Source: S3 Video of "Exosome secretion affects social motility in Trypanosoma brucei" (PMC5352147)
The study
The authors work with the procyclic (insect-stage) form of the parasite. On semi-solid agarose these cells show social motility: they move as groups and form projections radiating from the inoculation site. The authors test whether vesicles released by stressed parasites influence this movement.

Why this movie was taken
It is the protein control for a companion movie in which purified vesicles with the same amount of protein were placed at another projection of the same colony. Wild-type cells (Lister 427) were grown on the plate for about 3 days until projections had developed. Fetal calf serum (FCS, 10 µg) was then placed at the edge of one projection. Single panel, greyscale microscopy, no fluorescent marker described. The printed clock (hours:minutes) runs from 00:00 to 06:48, which over 35 frames is about 12 min per frame. Scale bar 50 µm. No label in the frames shown marks where the FCS was placed.

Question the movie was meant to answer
How do the cells at the edge of a projection behave over several hours after FCS is placed there?

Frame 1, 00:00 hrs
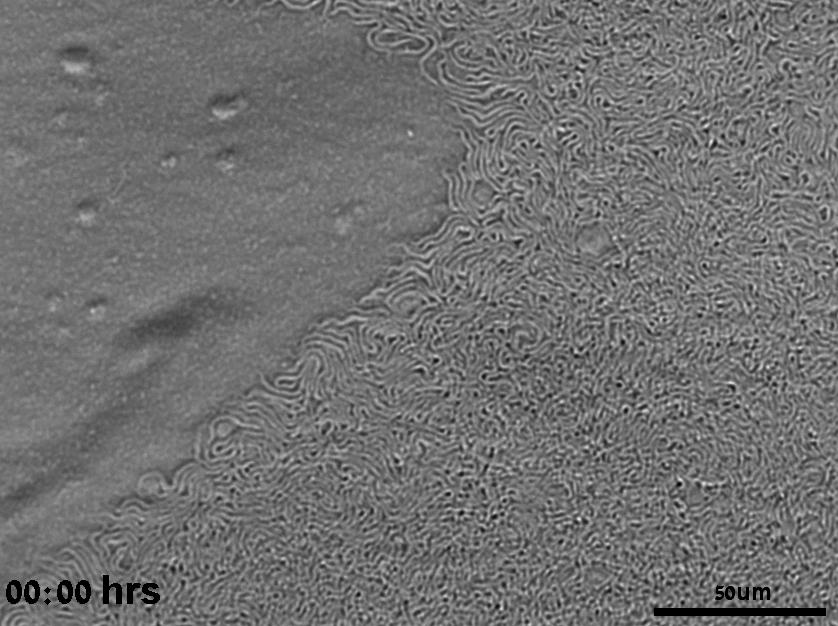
Procyclic *Trypanosoma brucei*, the tsetse-midgut form, fills this projection as a crowded sheet of slender cells. Each cell swims with a single flagellum attached along its body, whose beat usually travels from tip to base and pulls the cell forward, flagellar tip first. On semi-solid agarose the cells are confined to a thin surface film of fluid, and a projection advances as the group spreads outward and its cells divide. Work on other colonies shows that projections can sense and avoid one another, with flagellar cAMP signalling implicated. This experiment asks whether serum protein alone makes the edge advance, stall or retreat, so that any response to vesicles can be separated from a response to added protein.

At time zero the community is dense and its border is intact. Rim cells lie side by side in curved, looping files, probably because long flexible bodies align when packed and bend back where the film ends. Deeper in, cells are too tangled to trace individually, perhaps overlapping in layers. The agarose ahead holds no clear scouts; at most a thin cell end pokes past the rim. The border is scalloped and deeply indented, but a still cannot show whether it is moving. The serum's position cannot be identified, and the dark smudge on the agarose may simply be surface relief.

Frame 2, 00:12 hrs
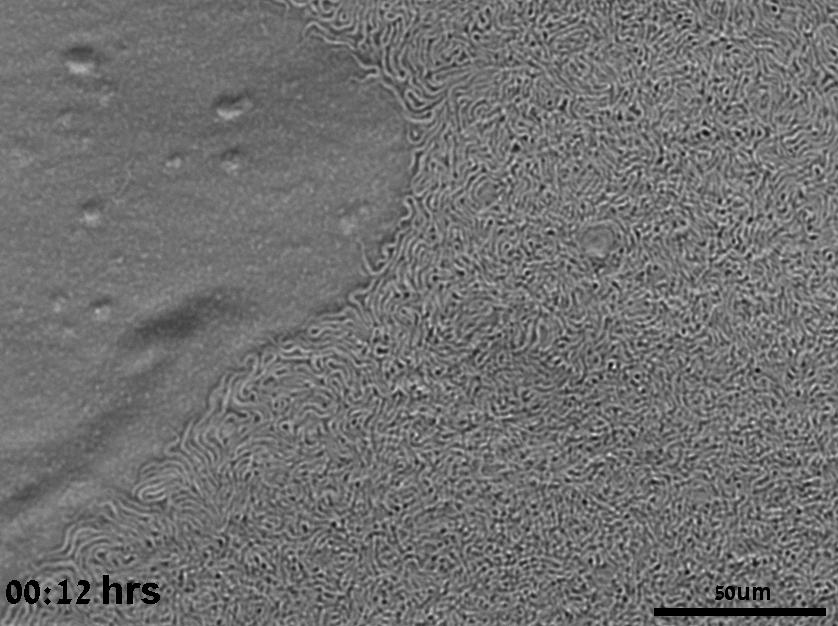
The parasites are advancing, most strongly in the deep bay: there and along the upper rim the front has moved about 10–16 µm over the agarose in 12 minutes, somewhat less than a typical procyclic cell length (about 20 µm). Fixed marks on the agarose shift by only about 1.5 µm, and the opposite way, so the spread is real. The advance falls off along the lower flank, to roughly 4–10 µm, and the lowest visible stretch has gained only 2–4 µm. The bay's margin now curves more smoothly.

Procyclic cells typically take many hours to divide, so new births at the rim cannot fill this strip; cells must be moving in from behind. The looping files have completely rearranged, which fits active swimming. Yet the front gains only about 1 µm per minute, far slower than a single swimmer. In other colonies, too, group speed does not simply follow the speed of single cells (PMC7987620), probably because the fluid film confines the cells and the group must push or wet its way outward.

One slender cell end projects from the bay, but no cell has left the group. So far there is no sign of retreat, although the serum's position remains unknown.

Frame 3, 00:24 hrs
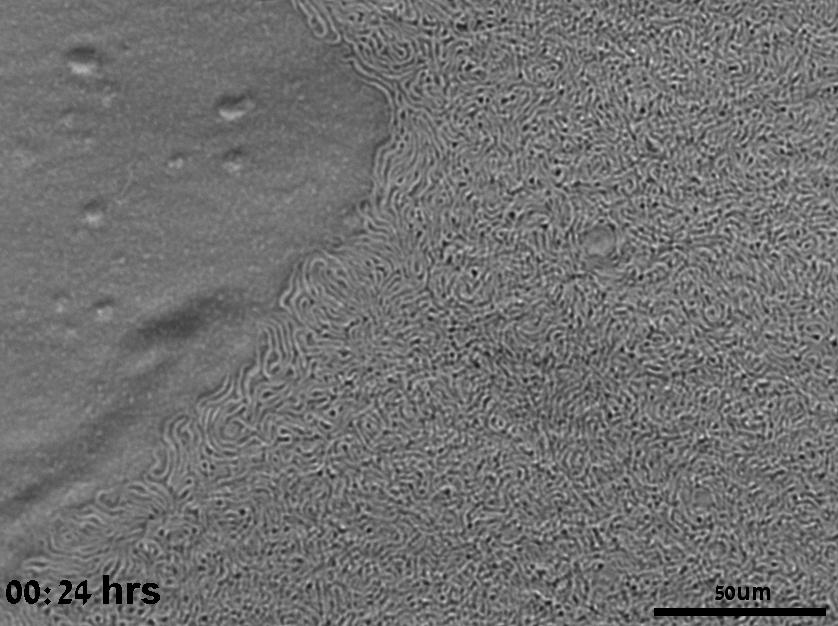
The parasites are still advancing, but now unevenly. The flank of the bay has pushed out by roughly 10–15 µm, about as far as before, while the rim farther along on either side has gained only a few micrometres or held still. Marks on the agarose shift by only about 1 µm, so this is real local spreading.

The cells there have formed a rounded lobe that covers the spot where a lone cell end stuck out at 00:12. That cell may have been an early probe, but one cell cannot be shown to have led the group. Within the lobe, cells lie in fanned parallel files that turn back at the rim, which suggests neighbours align and push the film boundary together. A local supply of fluid, or surface tension filling in the concave bay, could also produce the bulge.

The sheet stays dense behind it, and no cell has broken away. There is still no coordinated retreat.

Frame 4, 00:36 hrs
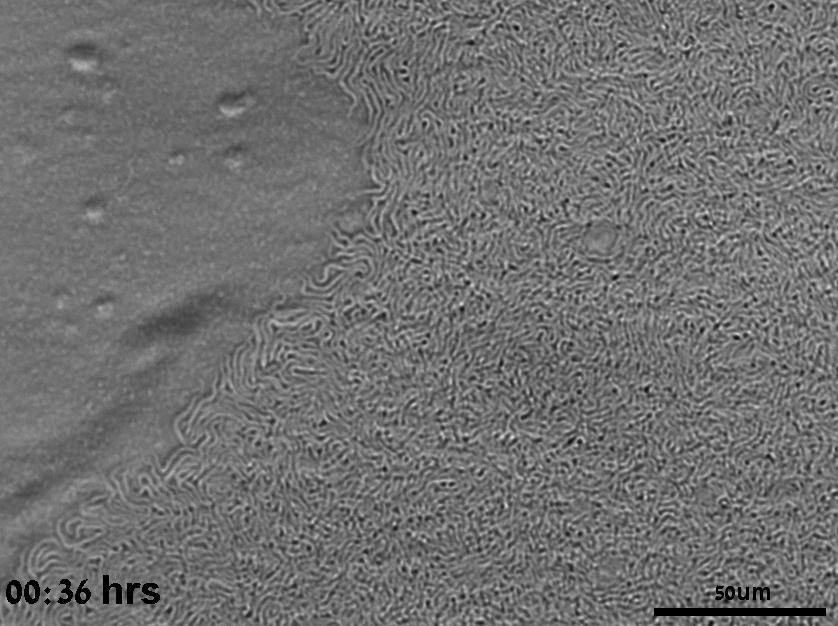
The community is still spreading, but the active stretch of rim has moved. Across the bay from the recent lobe, the upper rim, which gained little last interval, has pushed out about 5–10 µm. The lobe has broken up: its fanned files are gone, and the side facing the bay has drawn back by roughly 5 µm, leaving a notched margin with single files of cells reaching into the gap. Just below it the rim has crept forward a few micrometres, and farther along it has barely moved. The agarose marks have shifted by less than 1 µm.

This fits an edge without fixed leaders, where groups of swimmers align, push briefly and then turn back. The bay's deepest point has hardly moved while its upper side advanced, which weakens the idea that surface tension is simply filling the concavity. Uneven wetting of the agarose could still choose where the film yields.

The lobe's small setback is the first withdrawal seen. It is local, with the neighbouring rim advancing, so it does not look like a repellent response to serum.

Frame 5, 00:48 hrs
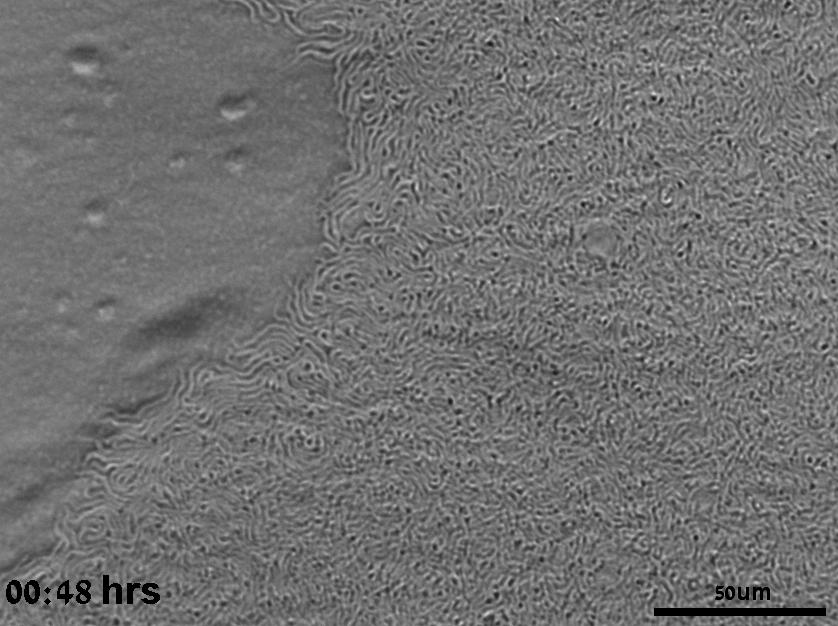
The parasites have resumed a broad advance, and the setback at 00:36 has been reversed. The bay's deepest margin, which had stalled, has moved out by roughly 10–12 µm. Cells have filled the notch left by the broken-up lobe, and the rim farther along the lower flank has gained up to about 15 µm. The narrow point at the bay's upper corner and the lowest visible stretch have barely moved, and the agarose marks again shift by less than 1 µm.

Because the bay has flattened while its upper corner stayed put, surface tension smoothing the fluid film regains support; I discounted it too readily at 00:36. Swimming probably still supplies the cells and some of the push: files at the rim have reorganised again, and behind them curved, whorl-like files suggest cells turning back and circulating when they meet the film's boundary.

No cell is isolated on the agarose. The brief, local withdrawal followed by recovery argues against sustained repulsion so far.

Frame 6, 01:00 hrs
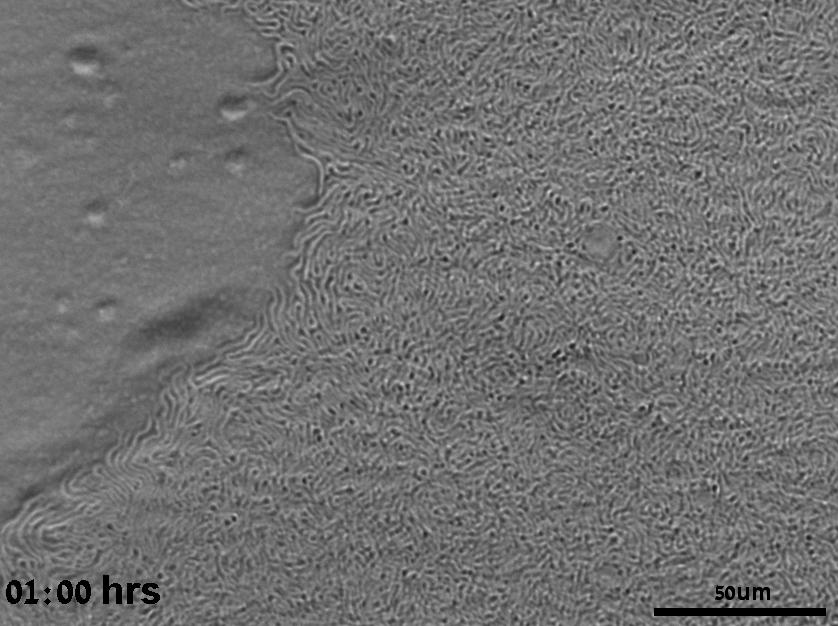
The parasites are spreading faster in places: the upper part of the former bay has surged roughly 15–20 µm in 12 minutes, the largest local gain so far, while the agarose marks stayed put. Behind this push, cells lie in long parallel files running toward the new front, probably a stream of swimmers feeding it, although stills cannot show their direction.

The bay has done more than flatten. The surge has formed a small lobe with new concave notches on either side, one lined by slender cells lying along the rim. Surface tension would smooth such notches, so it cannot be the only driver; cell pushing or uneven wetting probably helps.

The lowest visible rim has also advanced, by 10–15 µm or more, while a short stretch next to it appears to have drawn back several micrometres. That resembles the brief setback at 00:36, not a coordinated retreat. One hour in, the edge shows no general avoidance, though the serum's position remains unknown.

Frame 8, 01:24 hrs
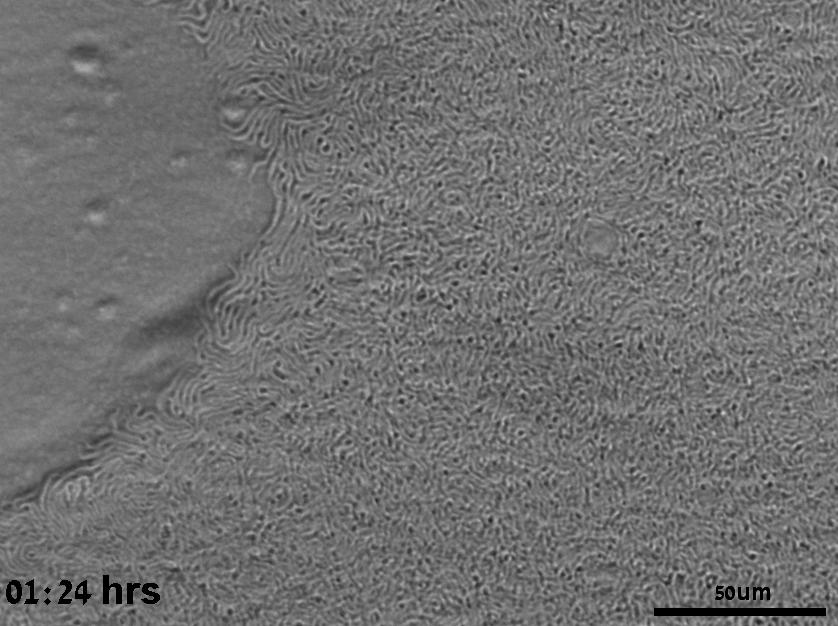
The parasites keep advancing in a relay: one stretch of rim pushes while another pauses, then they swap. The upper rim moved first, absorbing the notches beside the 01:00 lobe, and has gained roughly 15–20 µm by 01:24. The middle flank stalled and became notched at 01:12, then surged about 10–15 µm. The lowest rim gained only a few micrometres, while the agarose marks stayed put.

When the upper front moved, many of its cells lay nearly perpendicular to the rim; now the concave stretch between the two bulges is lined by cells lying along it. Probably outward-pointing swimmers push the film boundary, and cells turned along it contribute less.

Cells have reached two small agarose marks, partly surrounding one, and the border of the dark smudge. None of these features visibly stops them, though subtler differences in wetting could still guide the front. The notch at 01:12 again recovered within one interval, so sustained avoidance remains absent.

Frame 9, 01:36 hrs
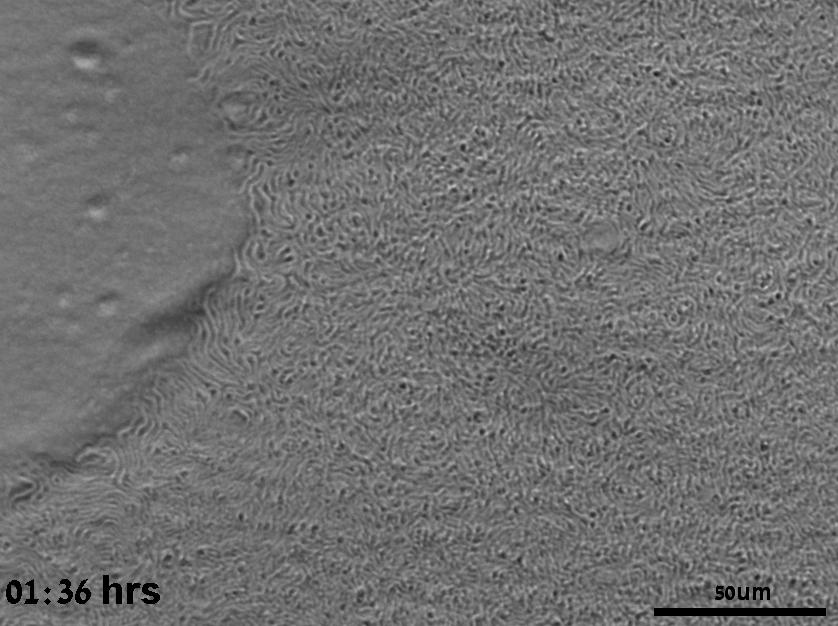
The parasites continue to spread, filling one hollow in their front while the topmost rim also pushes on. The concave stretch between the two bulges, lined at 01:24 by cells lying along it, has advanced about 7–10 µm and is still edged partly by wavy cells lying along the rim. That weakens my suggestion that cells turned this way contribute less. They may have reoriented between frames, or surface tension may have drawn the film forward here.

On the lower flank, the looping files of the separate bulges have reorganised into a broad bundle of nearly parallel files, some running obliquely to the rim. The notch between the bulges has filled, while part of the border just below has held or slipped back by a few micrometres. The lowest rim has gained up to about 5 µm.

The topmost rim has gained roughly 7–10 µm, and its cells have further engulfed the two agarose marks, so those features remain passable. With gains at the top and in the hollow, the small setback is local, and after 96 minutes there is still no sustained avoidance.

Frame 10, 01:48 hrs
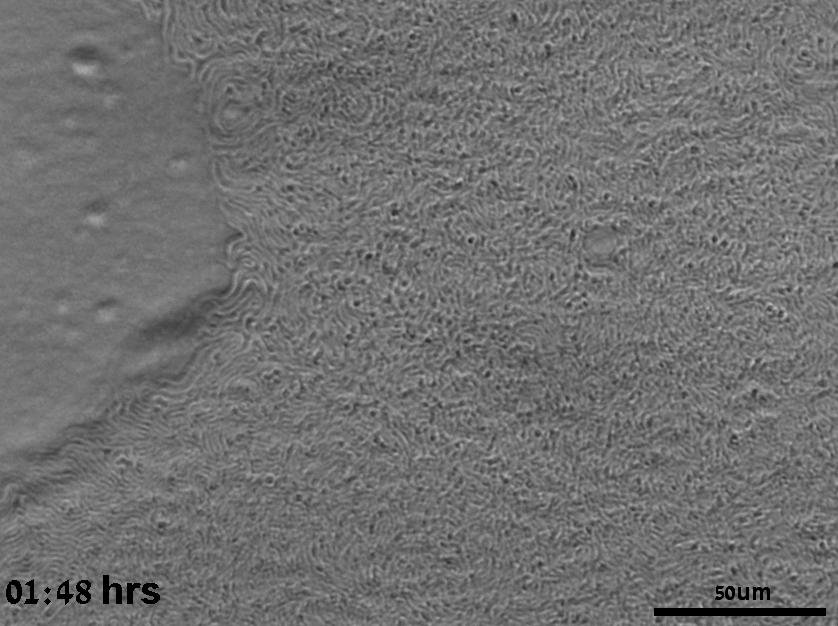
The parasites keep advancing along the upper rim and lower flank, while the stretch between them stalls. The upper rim has gained roughly 6–9 µm and now encloses the two agarose marks. Cells curve around one of them in concentric files, so it may be a small surface feature that deflects swimmers without stopping the front; circulation cannot be confirmed from stills. On the lower flank, cells have filled the hollow above the earlier looped files by up to about 9 µm, leaving a straighter border.

Beside the dark smudge, the rim has barely moved and has drawn back a few micrometres in one place. The bundle that met it obliquely now lies largely along it. This again fits outward-pointing cells pushing more effectively than cells turned along the rim, although cells may instead realign because the film is pinned there. With neighbours advancing on both sides, this looks like another local pause, not avoidance.

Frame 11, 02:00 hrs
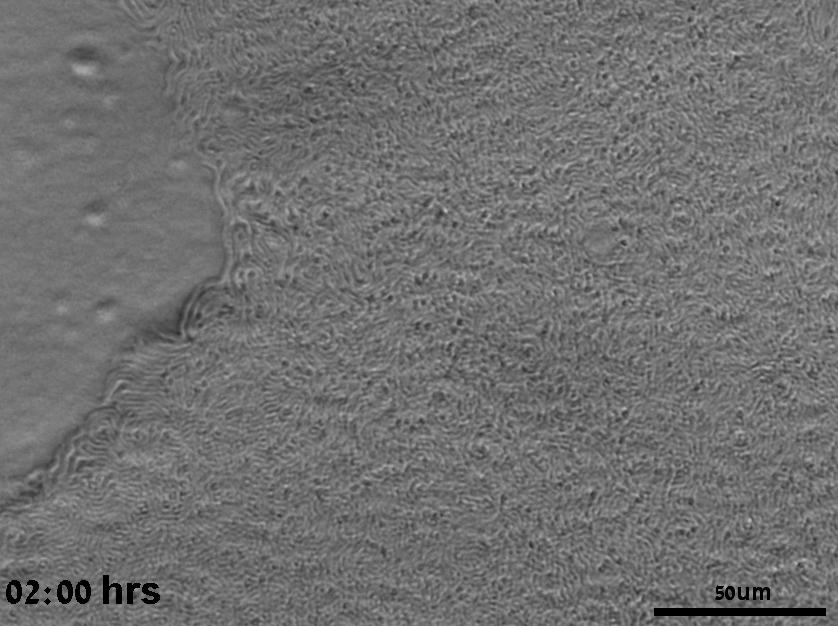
The parasites are still advancing by local pushes. The upper rim has gained roughly 7–10 µm while the adjacent middle stretch has stalled, and the rim beside the dark smudge has restarted, with cells bulging up to about 10 µm forward. The concentric files around the enclosed agarose mark have dispersed, so that arrangement was temporary.

Cell orientation alone does not predict advance. Slender cells line the stalled stretch lengthwise, but curved files also run along the rim of the new dome, which moved forward. The dome may be pushed by a crowd behind those outer cells, or surface tension may turn them along its border after it bulges.

The dome is growing onto the smudge, which has kept the same place on the agarose since 00:00. The smudge looks narrower because cells now cover part of it, so it is best read as fixed surface relief that swimmers can cross. The lowest rim appears to have drawn back by perhaps 5–8 µm. With advances elsewhere, this looks like local rearrangement, but whether it recovers needs watching.

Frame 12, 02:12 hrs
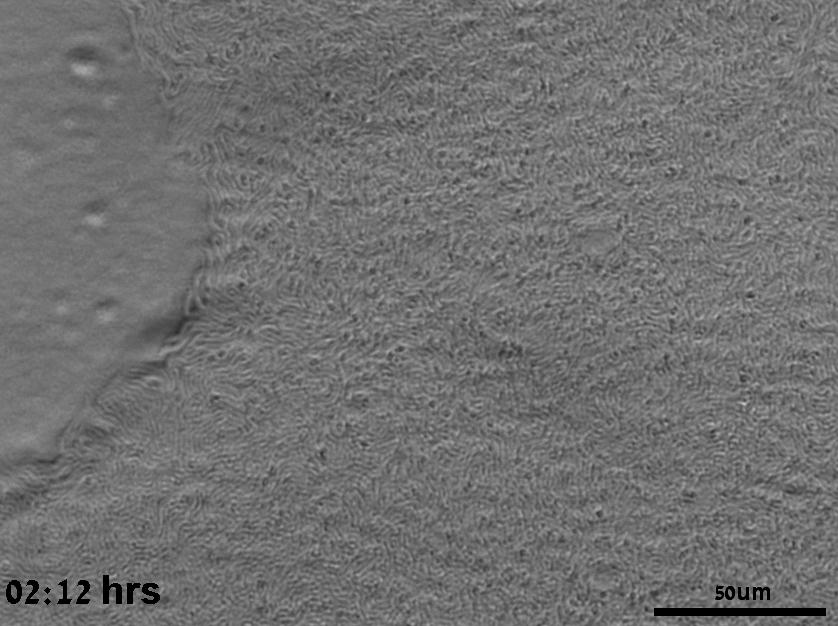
The parasites have restarted their advance along the middle stretch that stalled at 02:00, gaining roughly 4–7 µm. The smooth line of cells that edged it has given way to short, scalloped files, some meeting the rim at an angle. This swap again fits swimmers turning outward before the film yields, but cells may equally have reoriented after it moved.

The dome below no longer stands out. Its tip has held position while the hollow above it filled, so it has been absorbed into a straighter front, which swimming crowds and surface tension could produce together. Just below the former dome, cells have drawn back by about 3–6 µm, leaving a step in the rim beside the smudge.

The lowest rim has regained about 5 µm, recovering much of its earlier setback, and the upper rim has crept forward by several micrometres. Withdrawals thus remain small, local and short-lived, with no sustained avoidance of the agarose ahead.

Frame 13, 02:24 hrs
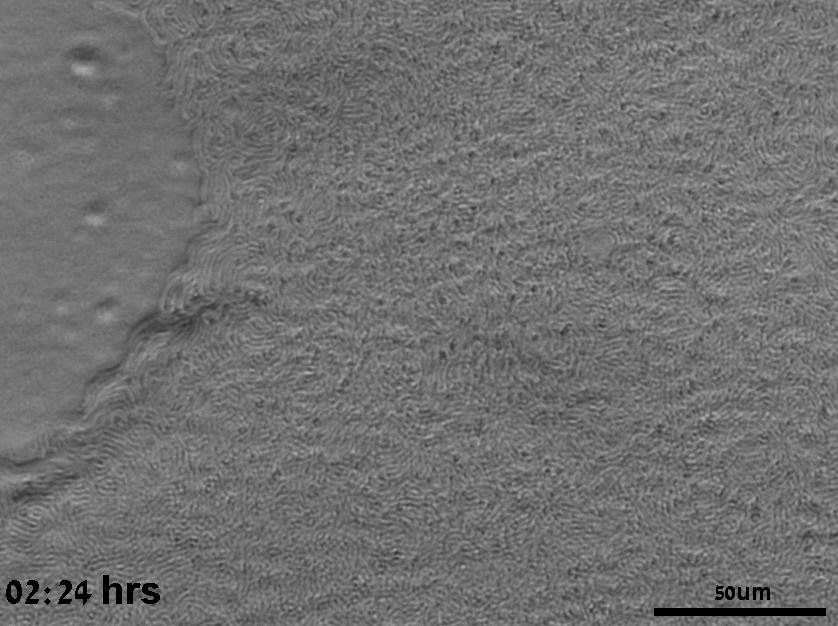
The parasites have reversed the setback beside the smudge and made this interval's main push there. Cells have filled the step seen at 02:12 and gained roughly 8–12 µm, covering most of the smudge, while the agarose marks stayed put. Above this push, cells fan in parallel curved files that bend toward the rim, probably neighbours aligning as they feed the front.

A dark, crease-like band now runs from the rim some 30 µm into the community. It lies exactly where the smudge lay on bare agarose at 00:00, so it is that surface relief seen beneath the cells that have crossed it. The files on either side point in different directions, so the relief may deflect swimmers, but it has not stopped the front.

Meanwhile, parts of the upper rim appear to have drawn back by up to about 6 µm, the middle stretch has gained only a few micrometres, and the lowest rim has held. With a strong advance nearby, this again looks like redistribution, not avoidance; whether the upper rim recovers will test that.

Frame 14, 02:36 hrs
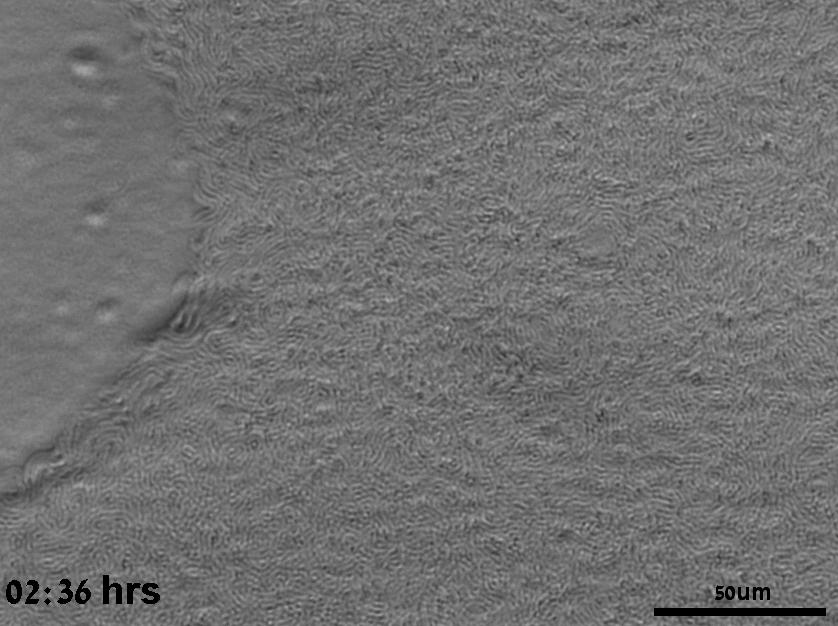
The parasites have drawn back along most of the lower flank, the broadest withdrawal so far. The rim beside the smudge has lost roughly 4–8 µm of its last push, and the lowest rim up to about 9 µm, while the agarose marks stayed put. One small rounded lobe still protrudes there, so the cells did not leave evenly. The upper rim has meanwhile regained several micrometres, reversing much of the setback flagged at 02:24.

The fanned files that fed the push have dispersed, and short parallel files now cross the dark relief at the rim. Part of that relief lies bare again because the cells that had just covered it have withdrawn. Its uncovering confirms the retreat against a fixed landmark; the relief itself has not changed place.

Swimmers have probably turned back inward, letting the film relax. Because neighbouring stretches have now withdrawn together, repulsion deserves more attention, but only persistence would separate it from the earlier reversible setbacks.

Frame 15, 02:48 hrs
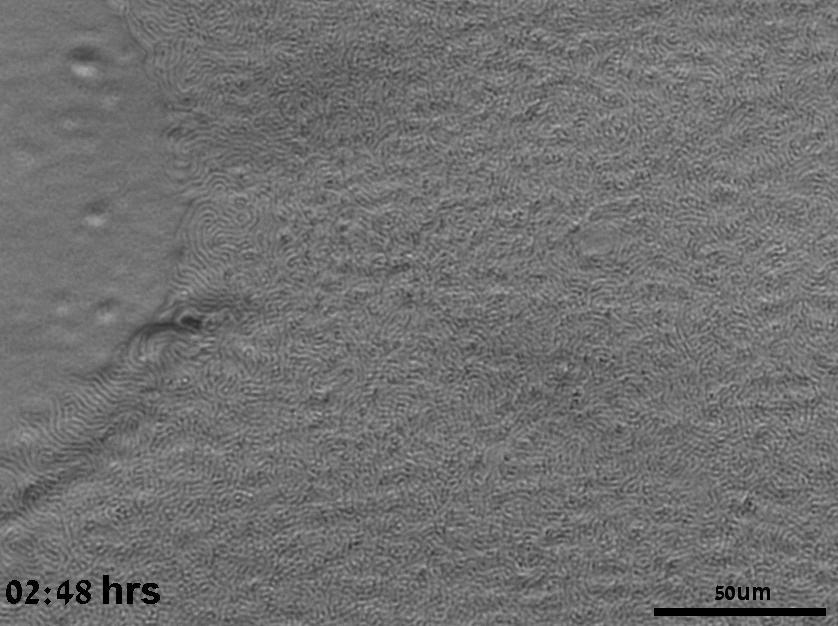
The parasites have reversed the broad withdrawal of 02:36 within one interval, which argues against sustained repulsion. Along the lower flank they have pushed out roughly 5–9 µm, and more in the lowest corner, where they have absorbed the small lobe left behind. The upper and middle rims have also gained about 4–7 µm in most places, while the agarose marks stayed put.

The newly occupied strip holds regular, parallel files, many meeting the rim at a steep angle, whereas the cells behind are tangled. In other colonies, cells stop at the fluid border with the flagellar tip outward, pack side by side like a palisade and later reverse into the interior (PMC7987620). The strip probably forms in that way, although stills cannot show which end of a cell points outward or how many layers it holds.

A dark band roughly parallel to the rim lies between the strip and the tangle. It was already a mark on bare agarose at 00:00, as was the crease above it, so both are surface relief that the front has now passed. They are not evidence of a thicker film.

